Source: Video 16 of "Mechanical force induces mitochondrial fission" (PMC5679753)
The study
The authors apply mechanical stimuli to mitochondria in cultured human U2OS cells (motile bacteria, an atomic force microscope (AFM) tip, uneven growth surfaces) and test how mitochondria respond and which cell components are involved.

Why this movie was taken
It tests the role of actin. Cells express GFP-Lifeact (actin) and matrix-targeted RFP (mitochondria). The caption says they had 90 min of cytochalasin D, an actin polymerization inhibitor (1 µg/µl in examples 1, 3, 5; 5 µg/µl in 2, 4, as printed). Several examples follow one another; the opening card reads "-Cytochalasin D", and whether the dash means untreated is unclear. Left: merge, displayed with actin red and matrix green. Right: the boxed area enlarged, actin above and matrix below, inverted so signal is dark. A round tip (2 µm sphere) approaches at t = 0 s, set at 15 nN, at the red ring; a green ring marks retraction ("Force release"). Arrowheads are author annotations. Clock in seconds; scale bar length not stated.

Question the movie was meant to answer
In drug-treated cells, what happens to the shape and continuity of mitochondria under the tip during pressing and after release?

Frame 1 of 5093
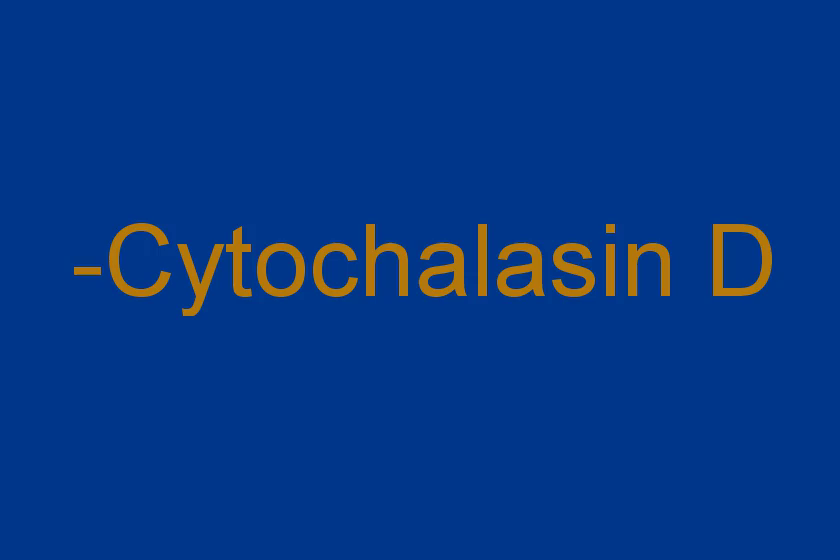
The system is the mitochondrial network of a human U2OS cell and the actin cytoskeleton around it. Mitochondria are double-membraned tubules that continually fuse and divide. In other work, division depends on the dynamin-related GTPase Drp1, which is recruited from the cytosol and constricts the tubule, often where the ER wraps it and where actin assembles through factors such as INF2 and Spire1C. Actin also forms the cortex and stress fibres, which carry and spread load applied to the cell surface.

The experiment presses a 2 µm sphere onto the cell at 15 nN, then retracts it. A squeezed tubule might thin, recruit the fission machinery and divide, or simply deform and recover. Cytochalasin D caps filament barbed ends and blocks polymerization, so it asks whether that response needs actin. It should also soften the cortex, so the same force may indent the cell more deeply; any change in outcome could therefore be mechanical as well as molecular.

No cell is visible yet, only the card "-Cytochalasin D", so the state of actin and mitochondria is unknown. The dash could mean untreated, whereas the caption says 90 min of drug; the Lifeact pattern, intact stress fibres versus collapsed clumps, should help decide.

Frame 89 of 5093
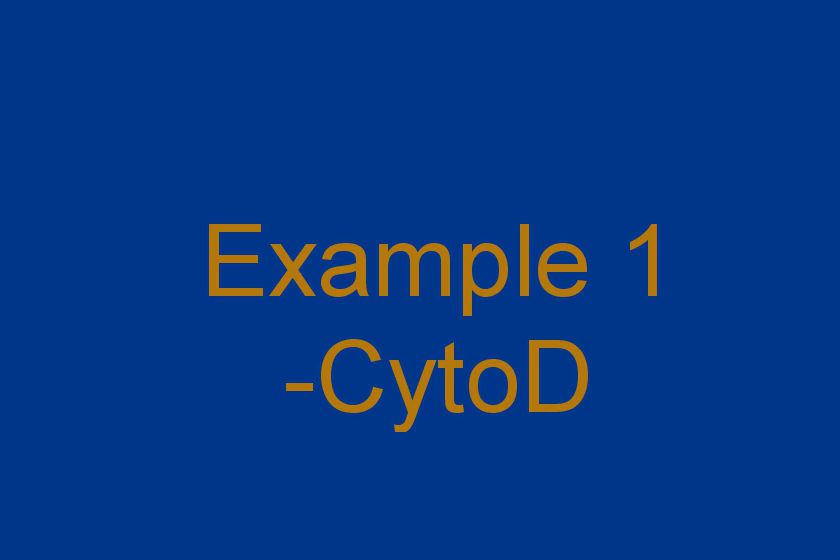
No cell has appeared yet: a second card, "Example 1 -CytoD", replaces the first, so nothing can be said about how actin or the mitochondria behave. The dash is repeated on the label of this individual example, which makes it a little more likely that it means "without drug" and that treated "+" examples follow later, but it could still be punctuation, and the caption lists example 1 as treated at 1 µg/µl.

The cell itself should settle this before the tip lands. If actin is assembling normally, Lifeact should mark long stress fibres and a continuous cortex; in other cells, cytochalasin D breaks these into bright foci and often makes the cell retract into arborised arms. The mitochondria's resting shape matters just as much, because a tubule already fragmented or constricted before contact could not be counted as a response to force.

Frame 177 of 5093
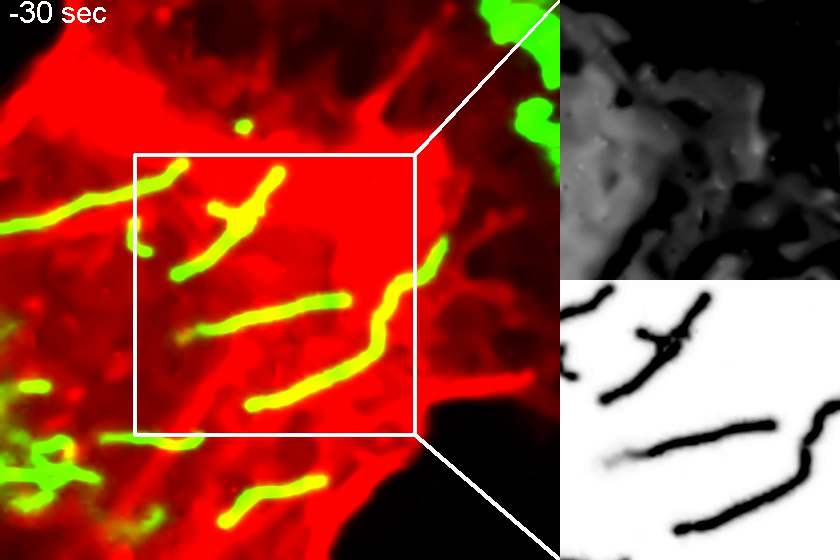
The cell is at rest, 30 s before the tip approaches, and its peripheral mitochondria are intact, well-separated tubules, so any later break can be judged against a largely unfragmented start. One is branched, and a long bent one has a slight narrowing at its kink. That dip in matrix signal existed before force, so a division there could not be credited to the tip alone. Another tubule fades at one end, more likely by leaving the focal plane than by thinning. Their extended shapes probably reflect support from microtubules, which cytochalasin D does not target directly.

Lifeact marks broad, patchy sheets, a thick oblique band and spiky arms at the cell edge, rather than an array of fine parallel stress fibres. The sheets stay spread and continuous, without isolated clumps or a retracted cell body, so the actin gives no clear sign of drug and fits reading the dash as "without". Saturated display hides finer structure, so this stays provisional.

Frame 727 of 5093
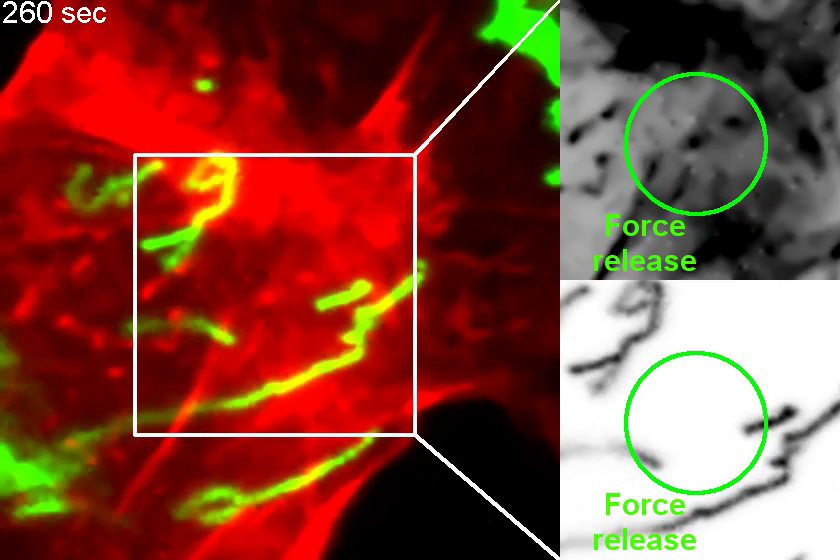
The pressed mitochondrion narrows, then splits, and stays split after release. Its midpoint thins at contact (0 s), though the tubule had already kinked 10 s earlier, so force may not have started every change. A faint bridge seems to persist in the defocused 60 s view; a clear matrix gap appears by 70 s. The two ends then move apart, which supports true division over a brief loss of matrix signal. The delay of about a minute fits staged constriction and scission, probably by Drp1, better than instant tearing, but Drp1 is not labelled.

The distal piece does not stay alone: from 110 s it meets the neighbouring bent tubule and forms a Y with it until about 190 s, then is free again by 250 s. That could be a brief fusion or only overlap. The neighbour straightens without lasting breakage at its earlier narrowing, then becomes zigzagged.

Lifeact clears under the tip gradually, beginning by about 30 s and deepest near 170 s, probably an indented or displaced cortex. The clearing is gone in the first image after release (190 s), so the cortex recovers where the mitochondrion does not. Thick actin bundles persist throughout, as expected if the dash means no drug.

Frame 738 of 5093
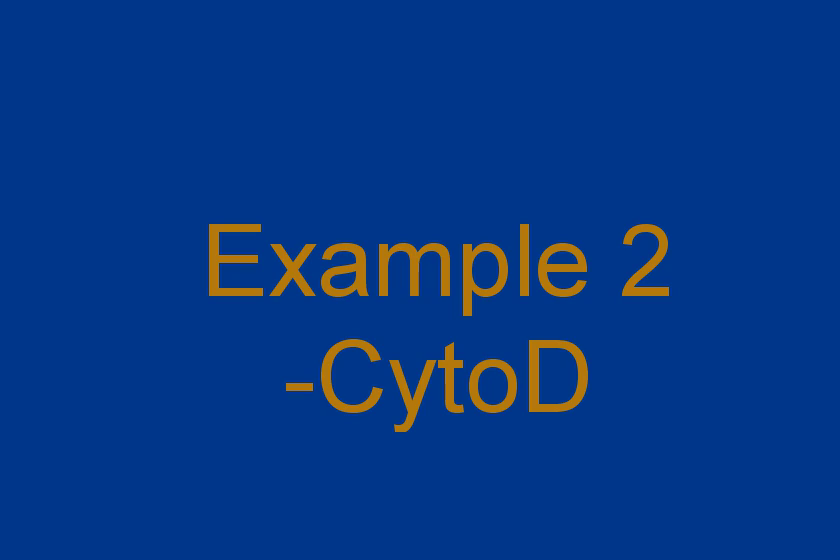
No cell is in view: example 1 ended with its mitochondrion still in two pieces at 260 s, and a card now introduces a second cell, "Example 2 -CytoD". One division in one cell cannot separate force-induced fission from the spontaneous fission these networks undergo anyway, so what matters is whether another tubule divides under the tip with a similar delay.

The caption ties two drug doses to the example numbers, yet both cards carry the same label, so the dash does not encode dose and most simply means "without"; the dose list would then belong to other, treated cells. The printed µg/µl is probably a slip for µg/ml: 1 µg/ml is about 2 µM, which already disrupts actin in many cell types, whereas 1 µg/µl would be about 2 mM. If this cell is untreated, it adds to the baseline against which division with actin assembly blocked should be compared.

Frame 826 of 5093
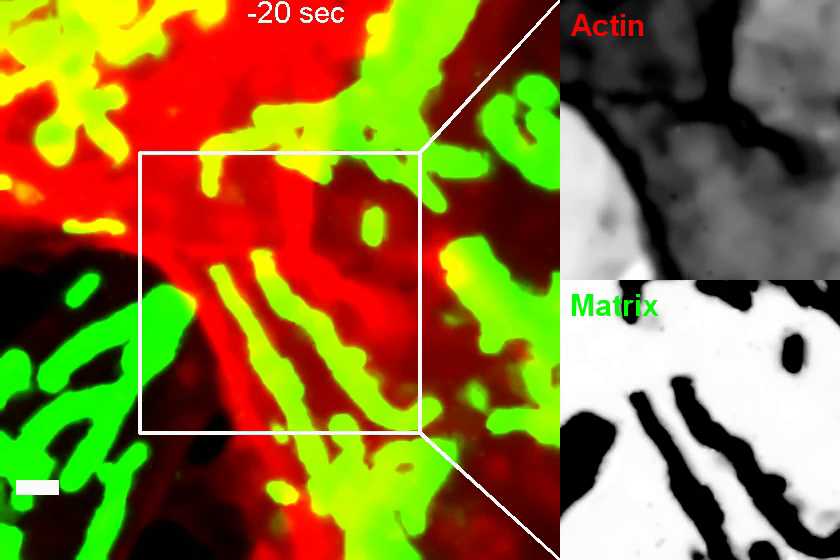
A second cell is at rest 20 s before contact, and its two target mitochondria are long, nearly parallel tubules, continuous within the enlarged area. Their outlines are gently bumpy but show no obvious constriction, so this is a cleaner starting point than the kinked tubule of example 1, although the saturated matrix signal could hide mild thinning. Both have free ends near the actin band, and a short separate mitochondrion nearby shows that some fragmentation predates the force. Their shared alignment probably reflects microtubule tracks.

Lifeact is concentrated in a thick, curved border and a branched, blunt-ended band over a diffuse background, with no array of fine stress fibres. A thick continuous border along a spread cell edge looks like an intact contractile margin, so the coarse pattern alone is not evidence for the drug. Mitochondria beyond the border lie where Lifeact is very weak, probably in a neighbouring cell expressing little of it, so the dark region need not mean lost actin.

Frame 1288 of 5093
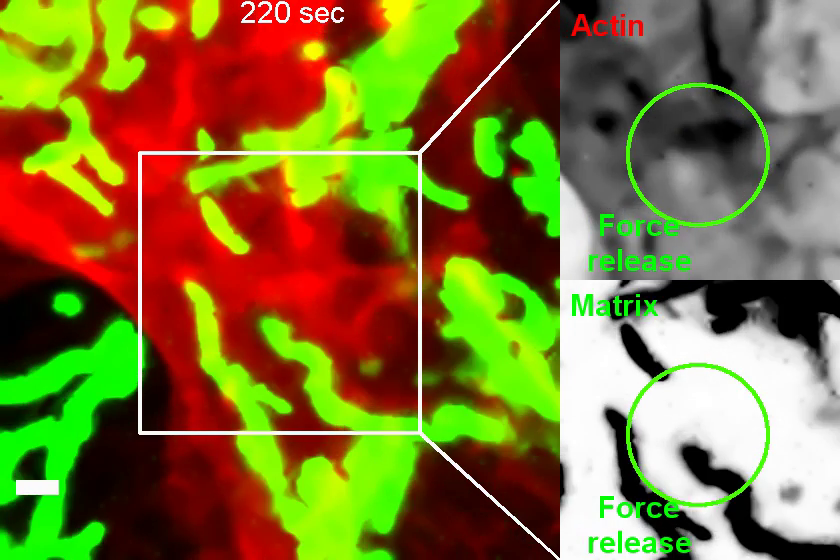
A second pressed mitochondrion thins at contact and divides about a minute later, repeating example 1 from a cleaner start. It shows no constriction at -10 s, but at 0 s its midpoint is reduced to a barely visible matrix thread. Matrix then returns: by 50 s a broad neck joins the halves, so the membrane had stayed connected while matrix was squeezed aside or out of focus. At 60 s the neck is pinched almost closed, at 70 s it is gone, and by 220 s, after release, the short fragment has moved well away, strong support for real scission. The adjacent tubule, also within the ring, stays continuous, so compression does not divide every mitochondrion it reaches.

Lifeact clears under the tip progressively, is lowest near 90 s, and returns about to its earlier level by 220 s, some 90 s after release, while the thick border and branched band become more diffuse. No obvious actin accumulation marks the division site, though a small pool could be missed. The immediate thinning is probably mechanical and the delayed scission probably Drp1-driven; neither step is directly tested here.

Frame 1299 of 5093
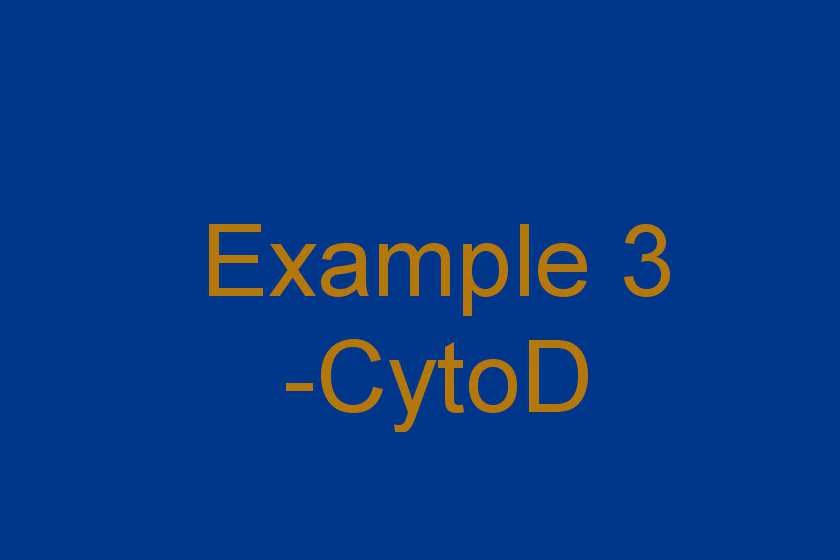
No cell is visible: the second example ended with its pressed mitochondrion still in two separated pieces at 220 s, and a card now introduces a third, "Example 3 -CytoD". Both cells so far followed the same order, with thinning at contact, a matrix gap about 70 s later and no rejoining of the two halves while filmed. That shared delay makes coincidental spontaneous fission less likely, although the authors chose these examples, so they give no division rate.

The label is unchanged, and the Lifeact of both cells kept thick bundles and spread sheets, so the dash most simply marks an untreated series. Another delayed division here would strengthen the baseline, but would say nothing about whether actin assembly is needed; that requires cells in which the drug has visibly disrupted actin.

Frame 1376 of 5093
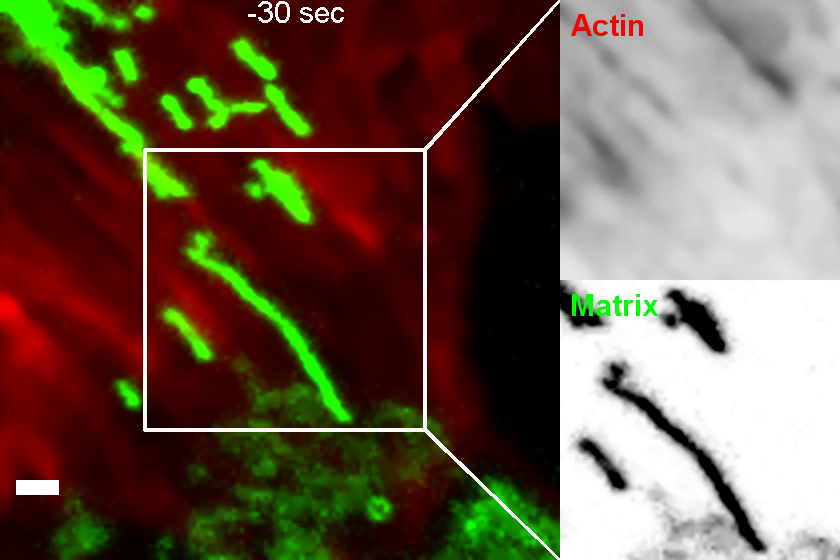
The third cell is at rest 30 s before contact, and its likely target is one long, gently curved mitochondrion whose matrix is continuous along the shaft. It ends in a small hooked knob, where a narrowing already exists, so a break there would be weak evidence for force; a break along the shaft would be stronger. Short rods surround it, one with a paler middle, so this network is already partly fragmented and spontaneous division is a real alternative.

Lifeact differs from the earlier cells: soft, roughly parallel streaks run along the same axis as the mitochondria, with few foci or collapsed clumps. They resemble blurred stress fibres, which supports reading the dash as no drug. The shared alignment probably reflects cell polarity and microtubule tracks. Grainy, diffuse matrix-channel signal near the tubule's far end is probably another cell or out-of-focus material, and could obscure a change there.

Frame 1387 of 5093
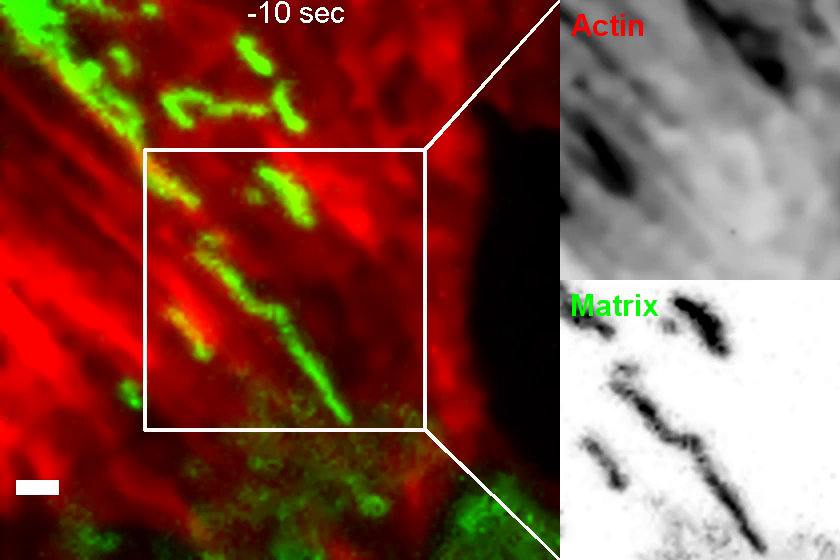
The target mitochondrion bends before the tip is recorded as landing: its smooth shaft has gained a sharp mid-length kink by -10 s, while the matrix stays continuous through it and the far end barely moves. Motors pulling along microtubules could buckle a tubule this way within seconds, or the approaching tip may already be disturbing the cell. Example 1 also kinked 10 s before contact, so bending alone cannot be credited to the 15 nN press, and a later break here would start from an already bent site.

The shaft also looks thinner, but matrix signal drops in nearly all mitochondria while Lifeact rises across the cell, so a focus or exposure change is likelier than constriction. Nearby, a short rod now appears joined to a branched neighbour, possibly by fusion or just overlap.

Lifeact now resolves clearer parallel bundles, strengthening the evidence that stress fibres persist and that this cell is untreated.

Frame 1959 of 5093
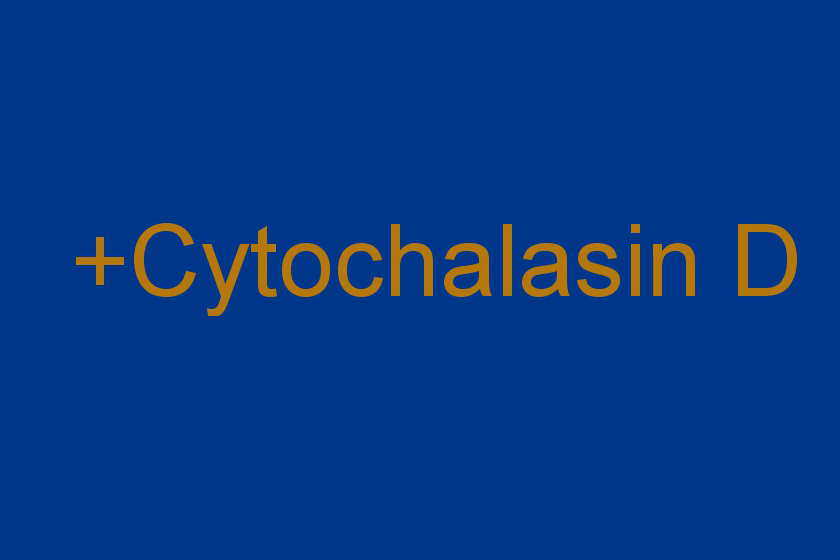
In this third cell the pressed mitochondrion sheds a side branch instead of splitting its shaft. A small bud stands at the pre-existing kink at contact. By 30 to 40 s it has become a thin-based branch, and the shaft beside it is narrowed almost to a gap. By 70 s the shaft is continuous again, so it recovered or re-fused, while the branch still hangs by a fine neck at 110 s. That neck is lost by 120 s and the fragment drifts away, supporting scission. By 340 s no separate fragment remains and a neighbouring mitochondrion has gained a new arm, so the fragment probably fused with it. The branch probably grew by membrane being pulled out: elsewhere, pulling draws out thin tails that Drp1 then cuts (PMC10998583). This slower division weakens the shared 70 s delay.

Lifeact clears gradually under the tip, is lowest from about 120 to 180 s, and refills after release (340 to 410 s).

The "+Cytochalasin D" card strongly indicates that the three "-" cells were untreated controls. The actin test starts now.

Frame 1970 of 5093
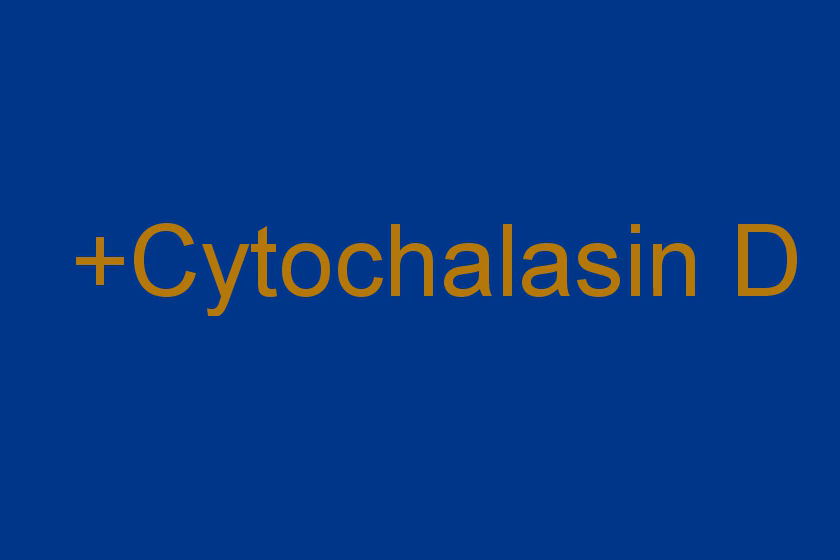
No cell is in view and the "+Cytochalasin D" card is unchanged, so there is still nothing to say about how treated actin or mitochondria behave.

The three presumed untreated cells now serve as the baseline: each lost continuity at or beside the pressed site, by midpoint scission at about 70 s in two and by shedding a side branch at about 120 s in the third. If the drug-treated tubules thin under the tip but stay joined, actin assembly probably contributes to the step from deformation to scission. If they still divide, newly polymerized actin is probably not essential. A tubule that barely deforms would be harder to read, because a disrupted cortex could change how the load reaches it. The caption's two doses probably belong to this series, if its examples are numbered afresh.

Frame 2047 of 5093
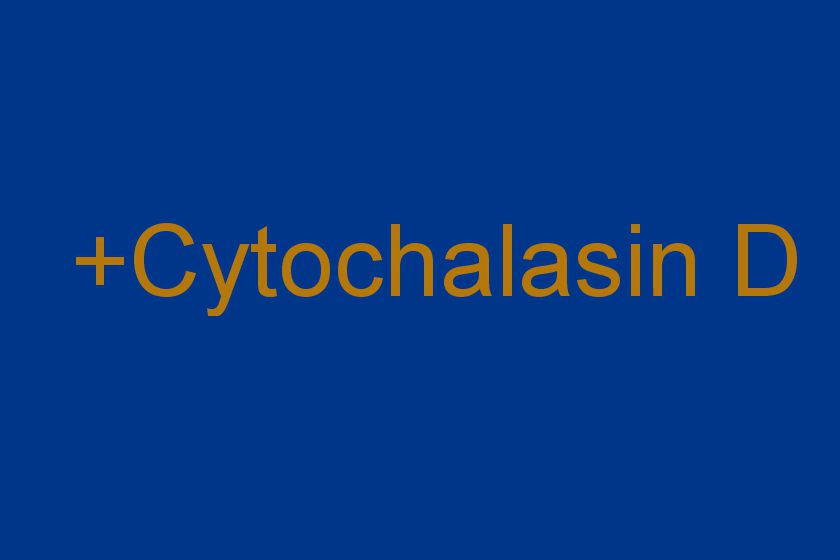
No treated cell has appeared yet: the "+Cytochalasin D" title gives way at about this point to a card reading "Example 1 +CytoD". The treated examples are therefore numbered afresh, so the caption's doses, 1 for odd and 5 for even examples, most simply belong to this series, and the three earlier cells stand as untreated controls. Nothing is added yet about how treated actin or mitochondria respond.

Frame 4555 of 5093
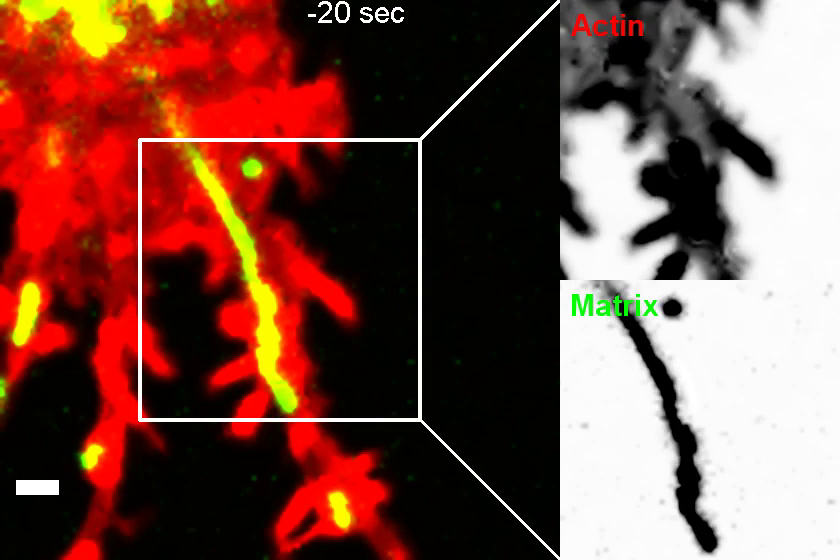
In four drug-treated cells pressed in turn, mitochondria thin under the tip at once and then part, so division after pressing persists with actin polymerization inhibited. In the first, a short tubule pinches at contact, parts by 50 s and leaves a rounded fragment that stays separate after release (290 s). In the second, a long tubule keeps a faint bridge at 60 s and parts by 70 s; another gap, at the edge of the pressed area, closes again by 160 s, so a gap alone does not prove scission. In the third, two parallel tubules part in turn, at 20 and 50 s. In the fourth, a tubule regains a bridge at 20 s and parts at 40 s, its partner by about 70 s; its release is not shown.

Lifeact under the tip falls by about 40 to 70% in the first pressed image, against under 20% in the untreated cells, which cleared gradually. A softened cortex could yield faster, but thin arms also give the tip less to indent. A round mitochondrion that appears beside the second target at contact and fades on release suggests that the tip shifts material through focus.

A fifth cell is now at rest, 20 s before contact. Its body has drawn back into thick, branched arms filled with irregular Lifeact masses, the arborised form expected of cytochalasin D. Its target is one long mitochondrion, continuous along an arm, with a bumpy far half.

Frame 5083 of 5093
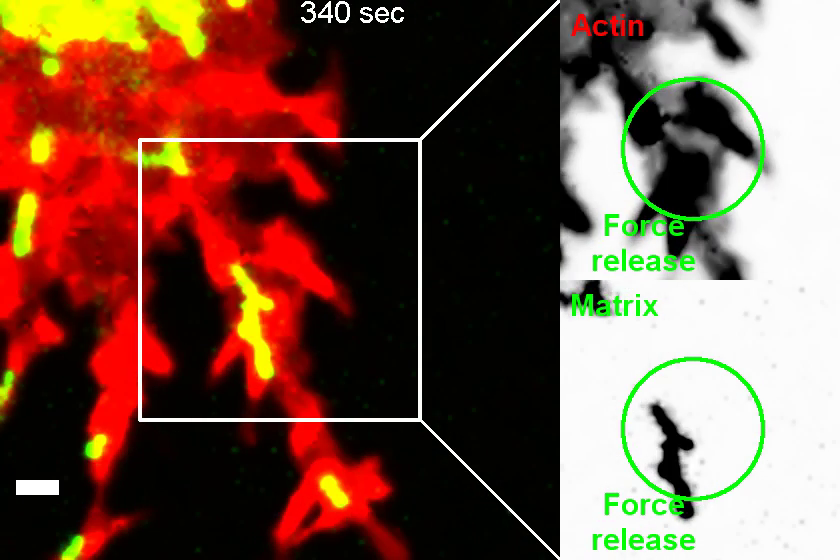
The fifth drug-treated mitochondrion also thins under the tip and then divides, so this step does not seem to need normal actin assembly. Its shaft narrows at contact (0 s), stays joined by a faint matrix thread at 90 s, and shows a gap at 100 s, later than in the other treated cells (20 to 70 s). From about 240 s the proximal piece draws back, and by 340 s, after release, it has left its earlier place, probably toward the cell body, while the distal piece stays in the arm, which supports true scission. The delay again fits Drp1: in Drp1-depleted cells pressed the same way by these authors, tubules bend and thin but stay continuous for about 5 min.

A second, more distal gap, present at contact and still there at 90 s, closes by 120 s into a branched fragment. That could be re-fusion, overlap or matrix returning through an unsevered neck.

Lifeact falls by about three quarters under the tip at contact. Over half its starting level is back in the first image after release (270 s), probably because the indented cortex springs back, and most by 340 s, perhaps by flow of existing actin.

In other work on U2OS cells, latrunculin A lowers Drp1 on mitochondria and blocks ionomycin-induced fission (PMC4755738), so force may bypass a step that actin normally serves; that is a guess. Residual filaments could still contribute, and chosen examples cannot show whether division became rarer.

